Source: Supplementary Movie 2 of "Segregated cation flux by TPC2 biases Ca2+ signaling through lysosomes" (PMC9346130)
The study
TPC2 is a cation channel of lysosomes with two natural activators, NAADP and the lipid PI(3,5)P2. The authors use cell-permeable mimics of these, TPC2-A1-N (for NAADP) and TPC2-A1-P (for PI(3,5)P2), alone or together, and measure ion signals and lysosome behaviour in cultured cells.

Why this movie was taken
It is one of three matching movies (TPC2-A1-N, TPC2-A1-P, both together) used to look at calcium on a subcellular scale. This one shows TPC2-A1-P alone (30 µM), applied directly to the imaging chamber. The cells are wild-type HEK-293, loaded with the calcium dye Cal-520 (green, brighter when cytosolic calcium rises) and with EGTA-AM, a calcium buffer. Imaging is by TIRF, which lights only about the lowest 140 nm next to the coverslip. Single panel with several cells; a # sign marks agonist addition. Acquired at about 50 frames per second; a clock in seconds is printed at top left, starting at 0. Many frames of the file are repeats. Scale bar 10 µm.

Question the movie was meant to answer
Does cytosolic calcium near the coverslip change after TPC2-A1-P is added, and if so where, when and how often?

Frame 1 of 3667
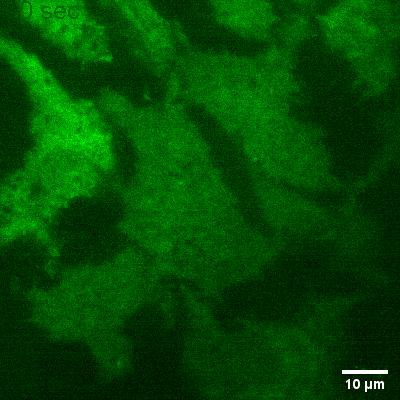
These HEK-293 cells are at rest, before any agonist, with cytosolic calcium held low by pumps that export it or return it to stores. Each footprint here is a thin layer of basal cytoplasm against the coverslip, filled with Cal-520; the dark gaps are where no cell adheres closely enough to be lit. The dye is diffuse within each cell, and no discrete calcium puff stands out in this single frame. Small dark spots in the brightest cell are probably organelles that exclude dye, perhaps including lysosomes, though nothing here identifies them. That cell's stronger signal may reflect more dye or closer adhesion as easily as higher calcium, so each cell must be judged against its own baseline.

Lysosomes store calcium, and TPC2 in their membrane can release it. In other work, PI(3,5)P2 opens TPC2 mainly to sodium, whereas NAADP favours calcium passage, and lysosomal calcium can recruit IP3 receptors on the nearby ER to amplify it. TPC2-A1-P will test whether the lipid-like mode alone raises calcium here. EGTA binds calcium slowly, so it should curb spread between release sites while leaving brief events at channel clusters detectable; a weak sodium-dominated response might leave the dye nearly unchanged.

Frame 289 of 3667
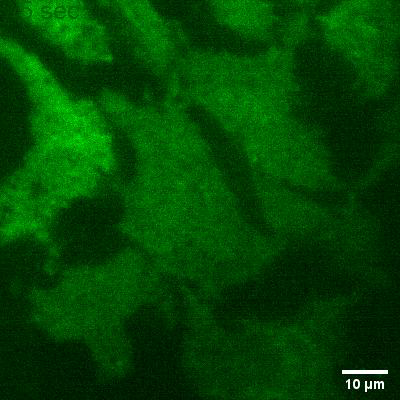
The cells hold their resting calcium steady over these first five to six seconds, before any agonist. Cal-520 stays diffuse in nearly every footprint, with no cell-wide rise, and no # mark has appeared, so this is baseline rather than a failed response to TPC2-A1-P. Leak into the cytosol is presumably matched by pumps returning calcium to stores or exporting it, with EGTA adding buffering. One exception comes at about 3 s: a cell cut off by the upper edge of the field brightens locally by about 20% and is back to baseline within 0.3 s. It is probably a spontaneous puff, which are rare but not absent in unstimulated HEK-293 cells (PMC5702060), so an occasional later puff need not be caused by the agonist. Events of tens of milliseconds could still have been missed.

The brightest cell keeps its lead over its neighbours without surging, which favours a standing difference in dye load or adhesion, though steadily higher calcium is not excluded. The slight dimming shared by several cells is more likely dye bleaching than falling calcium. The dark spots in that cell soften as the texture of neighbouring cells softens too, so a small focus change explains this better than dye-excluding organelles moving away. The cell edges barely move, so adhesion is stable and a later brightening would be easier to attribute to calcium.

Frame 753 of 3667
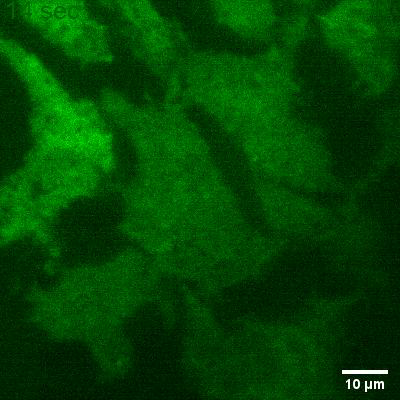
TPC2-A1-P is added at 10 s on the clock, marked by a # shown for only an instant, so the cells pass here from rest into exposure. In the roughly 5 s after it, Cal-520 stays diffuse in every footprint, with no cell-wide rise, spreading wave or clear puff above flicker. The agonist has to mix through the chamber and cross two membranes to reach TPC2 on lysosomes, so silence this early is not yet a failure. In other work, TPC2-A1-P responses in cells overexpressing TPC2 are smaller and later than those to TPC2-A1-N (PMC7108868).

A tiny bright point beside the long gap between the two central cells, and another near the tip of the lower-left cell's protrusion, hold their places throughout. That persistence argues against puffs; they are more likely dye trapped in a compartment or a spot of closer membrane contact, and should not be counted as responses later.

The texture of several cells blurs together until about 9 s and partly recovers from about 10 s, as a shared focus change would produce; adding solution may have contributed to the recovery. This accounts for dark spots in the brightest cell's narrow arm fading and returning. They are probably dye-excluding organelles, of unknown identity.

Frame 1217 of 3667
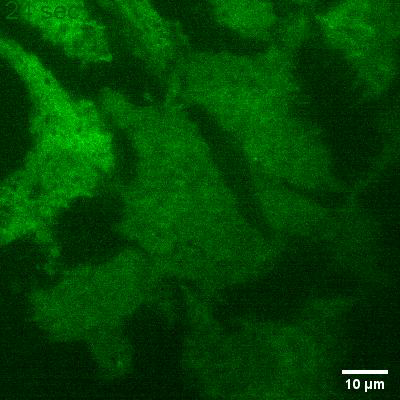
The cells remain at calcium rest from about 14 to 24 s, although TPC2-A1-P has now been present for 4 to 14 s. Cal-520 stays diffuse in every footprint, with no puff, wave or sustained cell-wide rise above flicker, so leak and calcium removal presumably still balance. This is now silence in the presence of agonist. It fits slow delivery to lysosomes, TPC2 passing mainly sodium, or too few native channels, and these frames cannot separate them. Puffs of tens of milliseconds could still escape notice.

What changes is how clearly the basal cytoplasm is resolved. In the brightest cell's narrow arm, a dye-excluding spot about 1 µm across grows more distinct while keeping its place, and fine texture sharpens in other cells too. That shared change favours a focus shift over organelles drifting into the lit layer. The spot's size would suit a lysosome or another vesicle, but nothing marks it as one. The bright points by the long gap and in the lower-left protrusion persist, again unlike puffs.

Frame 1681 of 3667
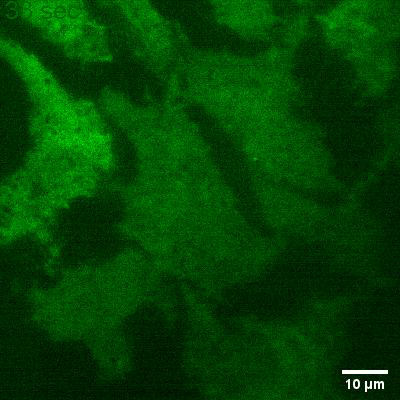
The cells still hold cytosolic calcium near rest from about 24 to 33 s, 14 to 23 s into TPC2-A1-P. Cal-520 stays diffuse in every footprint, with no spreading wave or sustained rise. The one hint of release is a flicker of about 25% near 29.6 s at the lower tail of the brightest cell, where the field cuts it off. It is gone within 0.3 s and close to the noise limit, so it is at most a possible puff. If it is real, the channels opened too briefly to leave calcium raised.

The brightest cell dims slowly if anything, as dye bleaching would produce, so its calcium is clearly not climbing.

In that cell's arm, the roughly 1 µm dye-excluding spot holds its place throughout. An organelle that stays put this long is probably tethered or confined near the basal membrane, though its identity remains unknown. No calcium flash surrounds it. The bright point beside the long gap also persists, again unlike a puff.

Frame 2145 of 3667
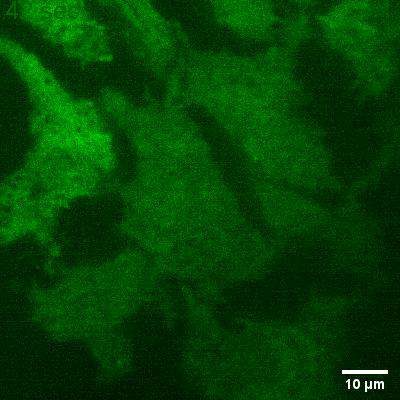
The brightest cell makes one brief local calcium release at about 34 s, some 24 s after TPC2-A1-P was added. Cal-520 jumps by about 30% in a small spot at the edge of its lower tail and is back to baseline in under 0.3 s, with no spread into the body. That speed and confinement fit a puff from a few clustered channels, held local by EGTA and diffusion. A moment of closer membrane contact at this edge is less likely but possible. With a puff also seen in another cell before the agonist, a single event cannot be credited to TPC2.

Otherwise the cells hold calcium near rest from about 33 to 42 s, with no wave or lasting cell-wide rise. The small lobe of the central cell facing the brightest cell varies slightly against the cell body without any flash, so contact, focus or noise explains it better than calcium release. In the brightest cell's arm, the dye-excluding organelle remains in place, with no calcium signal around it.

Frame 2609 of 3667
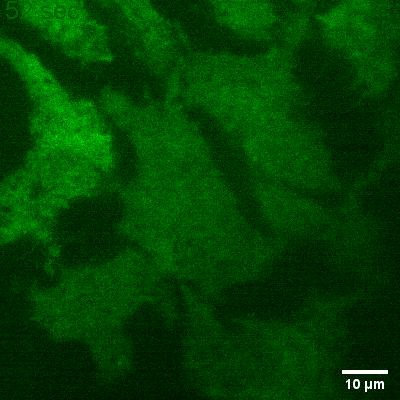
The central cell begins to release calcium at its lower margin, near the border with the lower-left cell. At about 44 s a brief spot brightens there by about a third and is gone within 0.3 s. At about 50.7 s, some 41 s after TPC2-A1-P, the same spot switches on abruptly, in under 0.2 s, and this time stays raised by roughly half, still lit as the interval ends at 52 s. It dips almost to baseline once, near 51.5 s, then recovers, which suggests channels closing and reopening rather than one slow leak. The rise stays within a few micrometres, with no wave, as expected if EGTA and diffusion hold the calcium near its source.

A puff from IP3 receptors in HEK cells lasts only about 30 ms at half height (PMC6127726), so the second signal is too long to be a single ordinary puff; a burst of openings at one site is likelier. TPC2 on nearby lysosomes is a candidate source, since TPC2-A1-P evokes sparse local signals in HEK cells in other work (PMC10931537), but nothing here marks lysosomes.

Elsewhere calcium stays at rest. The brightest cell's dye-excluding organelle keeps its contrast and place, and slow dimming across cells fits bleaching.

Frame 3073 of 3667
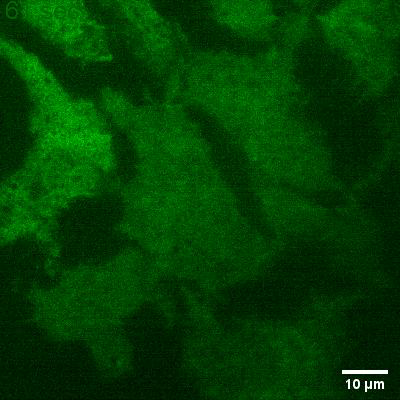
The central cell's local release builds to a peak and then shuts off. Cal-520 at its lower margin stays raised from 52 s, surges to about twice its baseline near 53.8 s, and is back close to baseline by about 54.6 s. From its start at 50.7 s, the whole event lasts about 4 s. At its peak it is about 3 µm wide at half height and is nearly lost beyond about 8 µm, so no wave forms. The plateau, a brief dip near 52.7 s and the late surge fit a channel cluster opening repeatedly, then recruiting more openings before closing. The margin is not left brighter, which argues against a lasting change in membrane contact.

TPC2 on lysosomes, ER IP3 receptors, or both could supply this calcium. In HEK cells, local signals evoked by TPC2-A1-N survive loss of IP3 receptors (PMC10931537), so an ER source is not required, but the release comes over 40 s after TPC2-A1-P and could still be spontaneous.

Two other spots flicker soon afterwards, by about 40%: the brightest cell's tail edge at 55.6 s, where it had flashed at 34 s, and a point on the seam between the central and lower-left cells, about 5 µm from the main site, at about 55, 56 and 59 s. The seam flickers could be puffs or membrane contact. Through 61 s, calcium otherwise stays at rest.

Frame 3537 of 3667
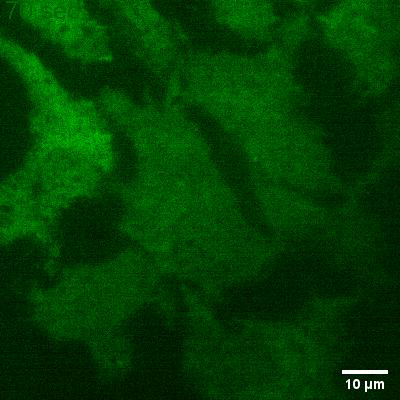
The cells hold calcium near rest from about 61 to 70 s, and the central cell's long release does not recur at its earlier strength. Cal-520 at that cell's lower margin is at its baseline level, so the channels closed and buffers, diffusion and pumps cleared the ion. At about 67 s the same spot brightens weakly, by about 20%, and is gone within 0.3 s. Coming at the place that fired at 44 s and again at 51 to 54 s, it supports a fixed release site rather than chance flicker, though the signal is small. No wave or lasting rise appears in any cell.

A minute after TPC2-A1-P, the response therefore remains sparse and local. That fits TPC2 passing mainly sodium in this mode, though low native TPC2, EGTA buffering and puffs too brief to catch remain alternatives. Without a vehicle recording, even these few events cannot be firmly assigned to the agonist.

The dye-excluding organelle in the brightest cell's arm keeps its place, with no calcium flash around it, although it softens slightly by the end along with that cell's fine texture, probably through slight defocus.

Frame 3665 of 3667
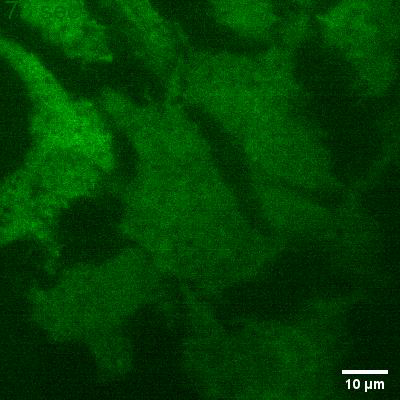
The cells finish the recording at about 73 s with calcium near the coverslip at rest. Cal-520 stays diffuse, with no clear puff, wave or lasting rise, and the central cell's release site is quiet; a faint flicker on its seam with the lower-left cell near 72 s is too close to noise to count. The dye-excluding organelle in the brightest cell's arm keeps its place and contrast. The bright point by the long gap weakens in the last frames, which slight defocus or noise could cause.

In the 63 s after TPC2-A1-P, calcium rose only in small spots: repeatedly at one site in the central cell, once for about 4 s, twice briefly at the brightest cell's edge, and in a few flickers on the seam. No cell showed a sustained, cell-wide rise. In the matching movies, with agonist also added at 10 s, local signals are far more frequent with TPC2-A1-N and more frequent still with both agonists. That ranking supports TPC2-A1-P driving mainly sodium flux, since low native TPC2, EGTA or slow imaging alone would be expected to limit all three. Each is a single field of different cells, so this is support rather than proof.

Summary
Resting HEK-293 cells keep cytosolic calcium low because pumps and buffers offset leak. Lysosomal TPC2 can release calcium, and nearby ER IP3 receptors can amplify it. In other work, TPC2-A1-P, like PI(3,5)P2, makes TPC2 mainly sodium-conducting (PMC7108868), so it may change calcium little. EGTA should keep any release local.

Before TPC2-A1-P, Cal-520 stayed diffuse apart from one brief local flash at about 3 s in a cell at the field's upper edge. The # mark appears for an instant at 10 s. For about the next 20 s no clear release followed. The brightest cell then flashed at its edge at 34 and 55.6 s. The central cell's lower margin flashed at 44 s, then released calcium from 50.7 to 54.6 s, with an abrupt start, a plateau about half above baseline, a peak of about twice baseline near 53.8 s, and a half width of about 3 µm. A weak flash returned there at 67 s. Brief flickers also appeared on the nearby seam with the lower-left cell from 55 to 59 s. No wave followed, and the cells ended at rest at about 73 s. Slow dimming probably reflects dye bleaching. The cells kept their outlines and adhesion.

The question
Yes, but only slightly and locally. After TPC2-A1-P at 10 s (frame 505), calcium near the coverslip rose at a few small sites, with the first clear event about 24 s later (frame 1709). I count about eight local events in 63 s among some ten visible cells, under one per cell per minute; very brief puffs could be missed, and those on the seam could be membrane contact. The largest was the 4 s release in the central cell (frames 2542 to 2731). No cell showed a sustained or cell-wide rise. By one common criterion for clear, longer local signals, this movie has one, against about 27 with TPC2-A1-N and 56 with both agonists, each in a single field. Since one flash preceded the agonist and no vehicle control is available, the movie cannot prove that TPC2-A1-P caused the later ones. A weak, local calcium response, consistent with mainly sodium-conducting TPC2, is the best reading.

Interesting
First, the central cell's site fired at 44 s, for about 4 s from 51 s, and weakly at 67 s. Repeated firing at one place is fairly certain for the first two and less so for the third. The long event far outlasts an ordinary IP3-receptor puff, about 30 ms at half height (PMC6127726), and its dips suggest a burst of openings. Whether it is lysosomal, ER or both is open. Repeat with labelled lysosomes, vehicle, IP3-receptor knockout and TPC2 knockout. TPC2 knockout matters because TPC2-A1-N raised calcium in cells lacking TPC2 in one study (PMC12446622), so the related compound needs the same test.

Second, flickers on the seam between two cells came within a second of the main release ending, about 5 µm away. They could be a second release site or small changes in contact. Confidence is low. Image a calcium-insensitive dye or membrane marker together with Cal-520.

Third, a dye-excluding body about 1 µm across stayed in the brightest cell's arm throughout without a calcium flash. It could be a tethered lysosome or other vesicle. I am fairly sure it stayed put, but not of its identity. Label lysosomes (LAMP1) and ER, and track them with Cal-520.

